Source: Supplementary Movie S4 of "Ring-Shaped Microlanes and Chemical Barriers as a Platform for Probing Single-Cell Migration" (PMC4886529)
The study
The authors confine single cultured cells to ring-shaped adhesive lanes made by microcontact printing, track their nuclei over days, and extract parameters that describe migration. They compare cell lines, drug treatment and lanes with or without a non-adhesive gap.

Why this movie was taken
It is the example of an untreated HuH7 cell, a cancer line the authors describe as more epithelial in character, on a ring without a barrier; it accompanies the comparison with the mesenchymal MDA-MB-436 line. Single panel: phase contrast in grey, nucleus stained with Hoechst 33342 in blue. The lane is fibronectin-coated, 20 µm wide, mean radius 50 µm; the surrounding surface and ring centre are passivated with PLL-PEG. The two white circles are drawn overlays, presumably marking the lane edges. 10x objective, one image every 10 min, printed clock 00:00 to 48:00 h, scale bar 20 µm.

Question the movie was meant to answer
How does a single HuH7 cell move along the ring over two days, in terms of speed, direction and shape?

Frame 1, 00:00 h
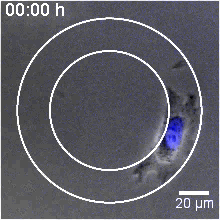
The system is one HuH7 cell, from a human hepatocellular carcinoma line, confined to a closed fibronectin track. Integrins can anchor the cell to fibronectin but find little hold on PLL-PEG, so persistent travel should be possible only clockwise or counterclockwise. In crawling cells generally, Arp2/3-driven actin assembly pushes out a lamellipodium, new adhesions grip the matrix, and myosin II contraction brings up the nucleus and releases the rear. On a ring with no ends, turning back must come from the cell's own loss or switching of polarity. The movie tests how fast, how persistently and in what shape this more epithelial cell travels; Hoechst, which binds DNA, makes the nucleus the position marker.

At the start the cell is already attached and spread over roughly a quarter of the ring. Its nucleus, about 20 µm long, lies along the lane near the inner edge, with dark gaps that are probably nucleoli. The thicker, phase-bright body surrounds it, while thin, irregular cytoplasm extends both ways. The clockwise end carries curved ridges resembling membrane ruffles, suggesting protrusive activity, but the opposite end is also spread. Polarity therefore cannot be assigned from one frame; the cell may be moving, or pulling in two directions at once.

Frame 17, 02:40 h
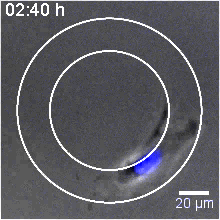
The cell has committed to clockwise travel, so the ruffled clockwise end was the front, settling the polarity left open at the start. Its nucleus advances without turning back, about 30 µm along the lane in 2 h 40 min (roughly 11 µm/h), with the largest step in the last half hour. Thin, faint cytoplasm spreads ahead of it, probably a flat lamellipodium whose exact limit is hard to see.

The rear follows less far: two trailing points, one at each lane edge, have moved only about half the nuclear angle, so the cell is stretching. Their slow release probably reflects persistent adhesions holding against myosin contraction. The inner margin cuts slightly across the passivated centre, probably as a taut cell edge strung between anchors on the fibronectin curve. The nucleus hugs this edge and turns with the lane, presumably guided by the cytoskeleton. The fading nucleolar gaps probably reflect focus drift rather than nuclear change.

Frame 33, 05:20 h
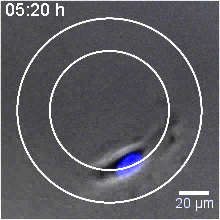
The cell keeps its clockwise polarity but travels in bursts. Its nucleus advances about 16° (about 14 µm along the lane midline, near 5 µm/h), half the earlier pace. Over half of that comes by 03:10; the nucleus then barely moves until about 04:00 before creeping on.

The rear sheds its inner-edge anchor during the first burst, leaving a single tail at the outer edge. That tail initially reaches back along the lane, then shortens and swings inward, becoming short and forked. Its persistence during the pause suggests that rear adhesions were a brake, though a weak front, whose limit remains unclear, could equally explain the slowing.

The cell body now lies along a chord, and its nucleus straddles the drawn inner edge. Tension between the front and the tail probably pulls the body straight, bridging the passivated surface rather than gripping it, although a small overlay offset could exaggerate the overhang.

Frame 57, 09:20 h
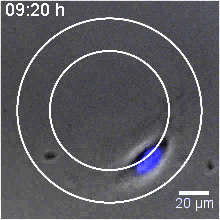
The cell reverses for the first time, without meeting any barrier. Its nucleus creeps about 9° further clockwise by 06:40, stalls until about 07:40, then travels about 26° back counterclockwise by 09:20 (about 23 µm along the midline, near 14 µm/h), fastest between 08:20 and 08:40.

The old tail shortens and is largely drawn in by 08:00, yet the cell does not surge clockwise. This weakens my suggestion that rear adhesions were the main brake and favours a failing clockwise front. The clockwise end then withdraws to a faint taper while a blunt, thick edge advances modestly counterclockwise, so front and rear have probably swapped. The swap may involve Rac-driven protrusion shifting to the old rear and RhoA–myosin contraction to the old front, but neither is labelled; elastic recoil could also contribute early.

Bridging peaks just before the turn: from about 06:00 to 08:00 roughly three-quarters of the nucleus lies beyond the drawn inner edge, over the passivated centre, probably held there by tension along the chord. As the clockwise end withdraws, the nucleus swings back until only about a fifth overhangs. The cell ends shorter, with a brighter halo that suggests thickening.

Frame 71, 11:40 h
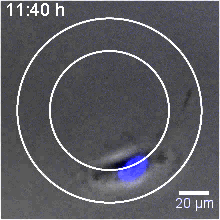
The cell reverses again, so the earlier front-rear swap was short-lived. Its nucleus creeps about 3° further counterclockwise to a turning point at 10:00, barely moves until about 10:30, then travels about 16° clockwise by 11:40 (14 µm along the midline, near 12 µm/h).

The stall is not rest. By 10:10 the cell has extended a narrow counterclockwise arm along the inner edge while its clockwise end forms a blunt lobe, so both ends are probably pulling. The arm then thins and shortens by 10:30, before the nucleus moves appreciably, so losing the counterclockwise grip probably freed the cell to follow its clockwise lobe. Elastic recoil may have helped at first, but the lobe's broadening and advance suggest renewed protrusion.

A streak that first appears just beyond the arm's tip at 10:10 stays in place near the outer edge, possibly a retraction remnant, though debris cannot be excluded. From about 10:30 the nucleus widens from roughly 13 to 16 µm while keeping its length, so its projected area grows by about a fifth. With the weaker halo, this fits respreading: cell spreading and nuclear projected area rise together in other cell types [PMC4177564].

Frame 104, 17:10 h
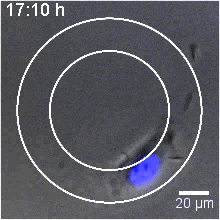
The cell reverses a third time, again with no barrier. Its clockwise run fades in two steps: the nucleus gains about 7° by 12:40, rests until about 14:00, gains another 7-8° by 14:40 and holds there until 15:10. It then travels about 20° counterclockwise by 16:20 (17 µm along the midline, near 15 µm/h) and slows, ending about 8° counterclockwise of where it stood at 11:40.

The new front forms before the nucleus turns. By 14:20 the inner margin reaches much farther counterclockwise as a long, straight edge with faint, thin cytoplasm beside it, even while the nucleus is making its last clockwise step; the nucleus follows only after 15:10. This order favours protrusion and fresh adhesion leading, with contraction then pulling the nucleus forward, rather than recoil. The thick clockwise end loses contrast by 16:20, suggesting it thins or retracts, though its limit is unclear.

The nucleus ends mostly over fibronectin, still tilted about 15° from the lane. Its projected area has grown by another fifth or so while the halo weakens, so it is probably flattening as the cell spreads, although true growth would look the same. Repeated switching within about 10 h suggests weakly stable polarity.

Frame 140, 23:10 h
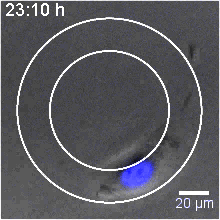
The counterclockwise run dies out and the cell falls into a long near-rest with no clear front. Over 6 h its nucleus gains only about 7° clockwise (near 6 µm along the midline, about 1 µm/h). It drifts clockwise until 20:10, slips a few degrees back by 21:10, then edges clockwise again. This is too hesitant to call a fourth committed reversal.

The cell is not inactive. A dark crease forms at its clockwise end by 18:10, deepens until 20:10, then gives way to irregular, ruffle-like texture farther clockwise near the outer edge. A short spike at the counterclockwise end disappears by 18:10, yet that end stays spread. Probably two weak protrusive zones now pull against each other, with the clockwise one slightly favoured.

The halo along the inner margin weakens, suggesting the cell flattens, though its straight, bridging shape persists, so tension has probably not vanished. The nucleus keeps its probable nucleoli, with no sign of mitotic condensation to explain the pause.

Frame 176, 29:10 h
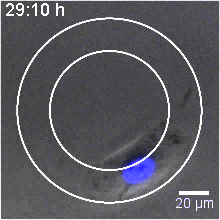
The cell stays in its near-rest, now about 12 h long, with no front winning. Its nucleus creeps about 5° (4 µm) counterclockwise by 25:10, then wavers and gives back part, for a net shift of only 2-3 µm. The small clockwise advantage I suggested before has therefore not held.

Protrusive activity seems to flicker between the two ends. A ruffle-like fold lies at the clockwise end at 24:10 and is gone by 25:10; folds then appear at the counterclockwise side near the outer edge at 26:10 and fade within an hour, and a short crease forms clockwise of the nucleus by 29:10. None is followed by sustained nuclear travel, so these ruffles probably fail to build adhesions strong enough to polarise the cell.

The inner margin remains straight, and the nucleus ends slightly farther over the passivated centre, consistent with lasting tension between two gripping ends. The nucleus stays oval and uncondensed, so mitosis still does not explain the pause.

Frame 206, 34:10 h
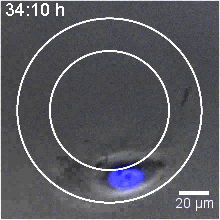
The cell's near-rest, by now about 16 h long, ends when a new clockwise front forms and the counterclockwise end then lets go. Until 33:20 its nucleus only wavers within about 4°; it then moves about 11° clockwise by 34:10, most of it after 33:40 (near 17 µm/h), at least as fast as its earlier runs.

The clockwise side is active first. A crease appears there by 30:50, followed by curled folds near the inner edge that last from 31:40 onward, longer than the earlier flickering ruffles. At 33:10 a thin, dark sheet spreads along the lane, reaching about 60° (over 50 µm) clockwise of a nucleus that has not yet moved, and it persists: probably a lamellipodium. The counterclockwise end weakens meanwhile. A dark patch there draws in by about 10° between 31:30 and 33:00, but the inner margin stays stretched until about 33:40. By 34:10 that end has pulled in by roughly 20 µm to a short taper. This order suggests that traction from the new front broke the tug-of-war, with rear detachment under myosin tension following; recoil may add to the jump.

The released cell shortens behind the nucleus, its brighter halo suggests thickening, its inner margin bows, and the nucleus settles over fibronectin. Clear probable nucleoli argue against mitotic rounding.

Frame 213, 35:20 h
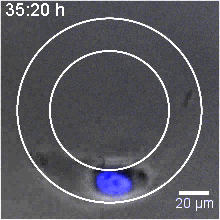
The cell turns its abrupt release into steady clockwise travel, so this now counts as its fourth committed reversal. Its nucleus moves about 10° in 70 min (9 µm along the midline, near 8 µm/h) without stalling. Elastic recoil should fade quickly, so this even pace favours active migration.

The front supports that reading: faint, patchy cytoplasm extends farther clockwise, and a dark, ruffle-like patch lies near the outer edge by 35:20, probably the leading part of a thin lamellipodium. The tapered counterclockwise tail shortens first and becomes a blunt, rounded rear by 35:00, advancing slightly more than the nucleus. Rear adhesions therefore seem to release easily, probably under myosin contraction.

The nucleus moves outward by about 2 µm to mid-lane, consistent with less tension pulling it along a chord. One curled fold at the inner margin stays nearly fixed as the nucleus approaches, so I should soften my earlier use of it as a sign of protrusion: it may be an anchored fold or debris.

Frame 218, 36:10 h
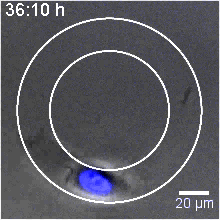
The cell keeps migrating clockwise, and its pace becomes uneven as front and rear fall briefly out of step. The nucleus advances about 14° in 50 min (near 13 µm along the midline, about 15 µm/h). It slows between 35:30 and 35:50 and moves fastest in the last 10 min.

The dark, patchy leading cytoplasm extends farther along the lane mostly before 35:50, ahead of that surge. This order fits protrusion and new grip coming first, with contraction then bringing up the body. The rear draws out into a point that stays almost put until about 35:40, then shortens and is largely withdrawn by 36:10, as the nucleus jumps. I should therefore qualify my claim that rear adhesions release easily: they probably hold briefly, then give way under myosin tension.

The old inner-margin fold fades by 35:50, while another fold travels just ahead of the nucleus. That one moves with the cell and is probably membrane wrinkling where the thick body meets the thin lamella. The nucleus tilts inward slightly more than the lane turns, suggesting pull along a chord.

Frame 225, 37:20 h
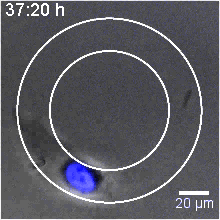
The cell sustains its clockwise run, the most persistent since its opening one: about 47° (roughly 40 µm) in the 4 h since the rear let go. Over these 70 min its nucleus adds about 12° (11 µm along the midline, near 9 µm/h), slower than the preceding burst and still uneven. It moves fastest between 36:40 and 37:00, then hesitates for about 10 min.

Dark, thin cytoplasm well ahead of the nucleus advances by a similar arc, though its limit is blurred, and the tapered rear is drawn in. Front extension and rear retraction are therefore roughly matched, as stable polarity should allow.

The fold ahead of the nucleus shifts outward and fades by 36:40; a new one appears by 37:00 near the outer edge, farther out on the lamella. This favours short-lived ruffles over my persistent wrinkle at the body–lamella boundary. The nucleus tilts further inward than the lane turns, probably under asymmetric pull from the front.

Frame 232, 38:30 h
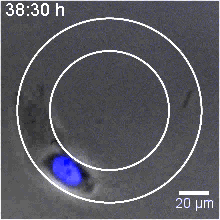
The cell keeps its clockwise polarity, bringing the run to about 59° (roughly 51 µm) in just over 5 h since the rear let go. Its nucleus gains another 12° (10 µm along the midline, near 9 µm/h) with no clear stall, so the engine runs more evenly than in the last two intervals.

The thin leading cytoplasm gains more ground than the nucleus, mostly before 38:10, although its limit is blurred. The rear, patchy and drawn out at first, becomes a short, rounded end by 38:30, having kept pace with the nucleus. The cell is now strongly lopsided, with a long, flat front and a compact body, as expected if protrusion is confined to one end and myosin contraction clears the other.

Folds keep appearing on the lamella: a dark, hooked one at 38:00, then one at the inner margin that shifts back toward the body. This is probably ruffles carried rearward, although at 10-min spacing they may be separate folds. The nucleus barely rotates as the lane curves, so its inward tilt lessens.

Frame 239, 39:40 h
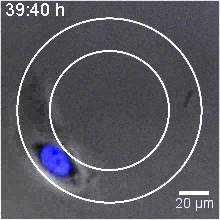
The cell carries its clockwise run to about 71° (roughly 61 µm) in just over 6 h, but its drive fades late in this interval. The nucleus gains about 12° (near 10 µm along the midline), of which roughly 10° comes by 39:00 (about 17 µm/h). It then creeps on and almost stops in the last 10 min.

The blurred, thin leading cytoplasm advances only a few degrees, so the body catches up with its own front. Meanwhile the compact, rounded rear gives way to patchy, thin cytoplasm that stays nearly fixed from 39:00 as the nucleus slows. This is probably a tail still gripping fibronectin, although weak protrusion at the back could look similar. Fading front traction and renewed rear resistance could both explain the slowing; polarity has not visibly reversed.

The fold at the inner margin stays almost still until 38:50 while the body closes on it, then disappears at the body edge. This weakens my idea that such ruffles are carried rearward.

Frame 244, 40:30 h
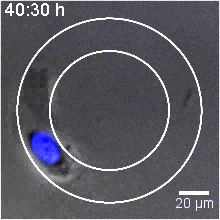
The cell recovers from its stall without reversing, extending the clockwise run to about 83° (roughly 72 µm) in just over 7 h. Its nucleus barely moves until 39:50, then advances to a total of about 12° by 40:30 (10 µm along the midline, near 12 µm/h on average), fastest between 40:00 and 40:10.

The rear changes first. Its patchy trailing cytoplasm fades and a compact, rounded end with a bright rim forms by 40:00, just before the surge, so a gripping tail, probably released by myosin contraction, fits better as the brake than weak protrusion at the back. The front also matters: after creeping during the stall, the dark, thin lamella takes its largest step, roughly 5°, in the same 10 min as the nucleus, and gains about 8-13° overall depending on where its faint limit is placed. Renewed front traction could therefore have driven the surge together with, or instead of, rear release; at 10-min spacing the two cannot be ordered.

By 40:30 the inner margin beside the nucleus bulges slightly over the passivated centre, with a small dark spot. This is probably membrane folding as the rear shortens; it may be a small bleb or a brief ruffle.

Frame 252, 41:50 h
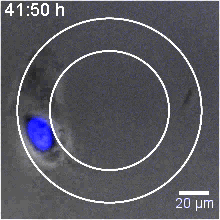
The cell settles into smoother clockwise crawling, extending the run to about 95° (roughly 82 µm) in 8.5 h. Its nucleus gains about 12° (10 µm along the midline, near 8 µm/h), with mild slowing but no clear stall, and turns by about as much as the lane curves.

The thin leading cytoplasm also advances by at least a similar arc, though its limit is blurred; small dark folds appear far forward near the inner edge at 41:10 and soon fade, probably ruffles. The rounded rear follows without leaving a tail, so new grip at the front and release at the back appear matched. The rear's bright rim dims after 41:00, suggesting that it thins slightly.

The bulge over the passivated centre weakens by 41:10, then returns broader and curled beside the nucleus by 41:50, moving along with the cell. This recurrence argues against one small bleb and favours loosely anchored membrane, gathered or protruding where integrins find little grip.

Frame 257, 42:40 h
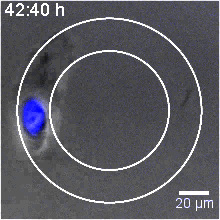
The cell speeds up while keeping its clockwise polarity, extending the run to about 109° (roughly 95 µm) in just over 9 h. Its nucleus gains about 14° (near 13 µm along the midline, about 15 µm/h), with the largest step between 42:10 and 42:20, so its smoother crawl was only a phase between bursts.

The rear again changes just before the surge: it compacts and its bright rim sharpens by 42:10, then dims and narrows to a blunt taper. This repeats the order seen around 40:00 and is consistent with contraction, probably by myosin II, helping to drive the body forward. But the thin lamella also leaps about 9° in the same 10 min as the nucleus's largest step, most of its gain of about 15°, and carries dark folds near its curved leading limit at 42:30. Protrusion and body movement therefore surge together, and front pull is at least as plausible a driver as a push from behind.

The bulge over the passivated centre shrinks as the cell advances, consistent with weakly held membrane being drawn back toward the lane. The nucleus turns with the lane and sits about mid-lane, suggesting little chordwise pull.

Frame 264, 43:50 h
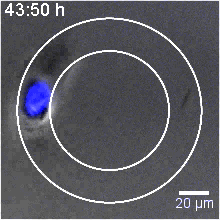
The cell keeps its clockwise polarity through another stop-and-go cycle, taking the run to about 123° (roughly 107 µm) in 10.5 h. Its nucleus gains about 14° (12 µm along the midline, near 10 µm/h): roughly half by 43:00, mostly in one 10-min step, then almost nothing until 43:30 before it moves again.

The rear creeps toward the stalled nucleus and brightens at its inner side by 43:30, just before movement resumes. The dark, thin lamella meanwhile barely advances, its limit gaining only a few degrees, so the body is closing on a nearly stalled front. Unlike the previous burst, this movement comes without a matching front step, which favours contraction, probably by myosin II, pulling and pushing the body up to adhesions already laid down.

Chordwise tension returns. The bulge over the passivated centre gives way to a long, straight inner margin reaching ahead of the nucleus, probably strung between a forward grip and the rear. The nucleus shifts inward by about 2 µm and tilts more than the lane turns, as such pull would predict. The rear ends broad and patchy, possibly thinning.

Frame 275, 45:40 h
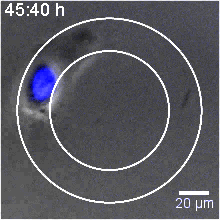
The cell settles into slow, even clockwise crawling, extending the run to about 136° (roughly 119 µm) in just over 12 h. Its nucleus gains about 13° (11 µm along the midline, near 6 µm/h), without the stalls or jumps of the last cycles, slightly faster before 44:40 than after.

The thin lamella reaches well ahead early: dark folds, probably ruffles, appear far forward by 44:30. Its blurred limit gains more than the nucleus overall. The patchy rear condenses between 44:30 and 45:00 into a compact end with a bright rim, yet no surge follows. Rear compaction therefore does not by itself predict a burst, which qualifies my repeated sequence; here contraction probably just clears the tail at the pace of the front.

The nucleus tilts with the pull until 44:40, then swings back by 45:00 to turn less than the lane. Cytoskeletal tension on it has probably been redistributed, perhaps as the rear let go, although the inner margin still bridges the passivated centre.

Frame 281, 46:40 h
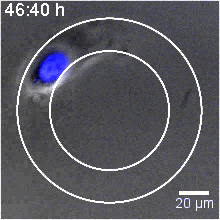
The cell leaves its slow crawl for another clockwise burst, taking the run to about 151° (roughly 132 µm) in just over 13 h. Its nucleus gains about 15° (13 µm along the midline), of which about 11° comes by 46:10 (near 19 µm/h); it then slows to about a third of that pace.

The rear keeps up with, or slightly gains on, the nucleus, and its bright rim sharpens mainly at 46:30, once the nucleus has slowed. Here rear compaction follows the burst, further weakening it as a trigger; the thick rear is probably still closing on a slower body. Front pull is the likelier driver. Dark specks appear far along the lane by 46:10 and folds by 46:40, probably ruffles on an advancing thin lamella.

The nucleus turns more than the lane and realigns with it, undoing its earlier lag, while the straight inner margin still bridges the passivated centre. Forward tension therefore probably persists.

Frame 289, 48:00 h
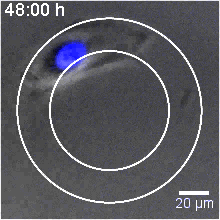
The cell ends the movie still polarised clockwise, stretching as its front outruns its rear. Its nucleus gains about 17° (15 µm along the midline, near 11 µm/h), fastest between 46:50 and 47:10, almost pausing by 47:30, then moving again. The final run reaches about 168° (roughly 147 µm) in just over 14.5 h.

A sharp leading fold appears far ahead at 47:00, in the middle of the nucleus's fastest phase, which fits front pull. It fades by the next frame and a similar edge returns at almost the same place by 47:50, as the nucleus resumes; the front therefore probably reached there once, early, and later motion brings the body up behind it. The rear advances much less than the nucleus, and its bright rim gives way to thin, patchy cytoplasm, probably a tail still gripping. The long inner margin spans farther over the passivated centre and the nucleus shifts inward by 2-3 µm, consistent with rising chordwise tension.

Over two days, this HuH7 cell's polarity was changeable early, then stable: four committed reversals and a 16-h near-rest preceded one long, uneven run. No barrier dictated any turn, so switching was probably internal, although unseen differences along the lane cannot be excluded; one cell cannot establish what is typical.

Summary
One HuH7 cell crawls on a closed fibronectin ring. In such crawling, actin-driven protrusion and new adhesion at one end pull against gripping adhesions at the other, with myosin contraction bringing up the body; none of these molecules is labelled here. The cell first travels clockwise, fading by about 07:00. It then reverses three times without meeting a barrier: counterclockwise from about 07:50 to 10:00, clockwise mainly from 10:30, and counterclockwise again from 15:10 to about 16:40. From about 17:10 to 33:20 its nucleus barely moves, while ruffle-like folds come and go at both ends, probably a balanced tug-of-war. At 33:10 a thin new front spreads clockwise, the counterclockwise end lets go by 34:10, and the cell starts one long clockwise run, about 147 µm in 14.5 h. That run alternates pauses with bursts, as a thin front, a compact body and an intermittently gripping rear fall in and out of step. Net travel is about 215° (near 190 µm), less than one lap.

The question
The movie answers this clearly for direction and speed in this cell, and reasonably for shape. The cell moves intermittently: runs average roughly 5–15 µm/h, separated by a 16-h near-rest, with four committed reversals. Frames at 09:20, 11:40, 17:10 and 34:10 show the turns; 36:10, 41:50 and 48:00 show the persistent run. Net speed over 48 h is only about 4 µm/h. Asymmetry, more than length, separates rest from travel. At rest the cell spans about 90° of lane with the nucleus near the middle; in the long run it is about as long or longer, but its thin front reaches about 55–75° (50–65 µm) ahead of the nucleus and a shorter body trails behind. The faint front limit is good only to several degrees. Moving and spread states with spontaneous switching are also described for MDA-MB-231 cells on straight lanes [PMC11062138]. One cell cannot represent HuH7 or the comparison with MDA-MB-436.

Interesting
1. New protrusion precedes nuclear movement twice: a counterclockwise edge by 14:20 before the turn after 15:10, and a clockwise sheet at 33:10 before the release. Front growth may therefore break the balance, with rear detachment following, although the first turn came as the old front withdrew. Moderately sure. The first two clockwise runs also stopped within about 3° of each other, so the lane may matter: MDCK and Caco2 cells on lines tend to reverse at the edge of their own deposited footprint [PMC8257581]. Image paxillin and a Rac or RhoA sensor, laser-cut one end during rest, and repeat on cell-conditioned rings.

2. The cell bridges the passivated centre with a straight inner margin, and its nucleus shifts inward (05:20, 17:10, 48:00), with about three-quarters of it over the centre at 06:00–08:00. A tensed actin cable strung between adhesions could explain this. The bridging is clear, the cable a guess. Label actin and myosin, add blebbistatin, and vary ring radius.

3. The nucleus's projected area rises by nearly half between about 10:00 and 16:30, mostly by widening, then stays large, yet no mitosis is visible in 48 h. The rise accompanies a fading halo, so flattening during spreading is likely [PMC4177564]; but the area stays large when the body is compact again after 34:10, so growth through a slow or arrested cycle may also contribute. Hoechst illumination damage could play a part. The enlargement is clear, its cause uncertain, because the stain is saturated and height is not measured. Use a FUCCI reporter, nuclear z-stacks and reduced-exposure controls.

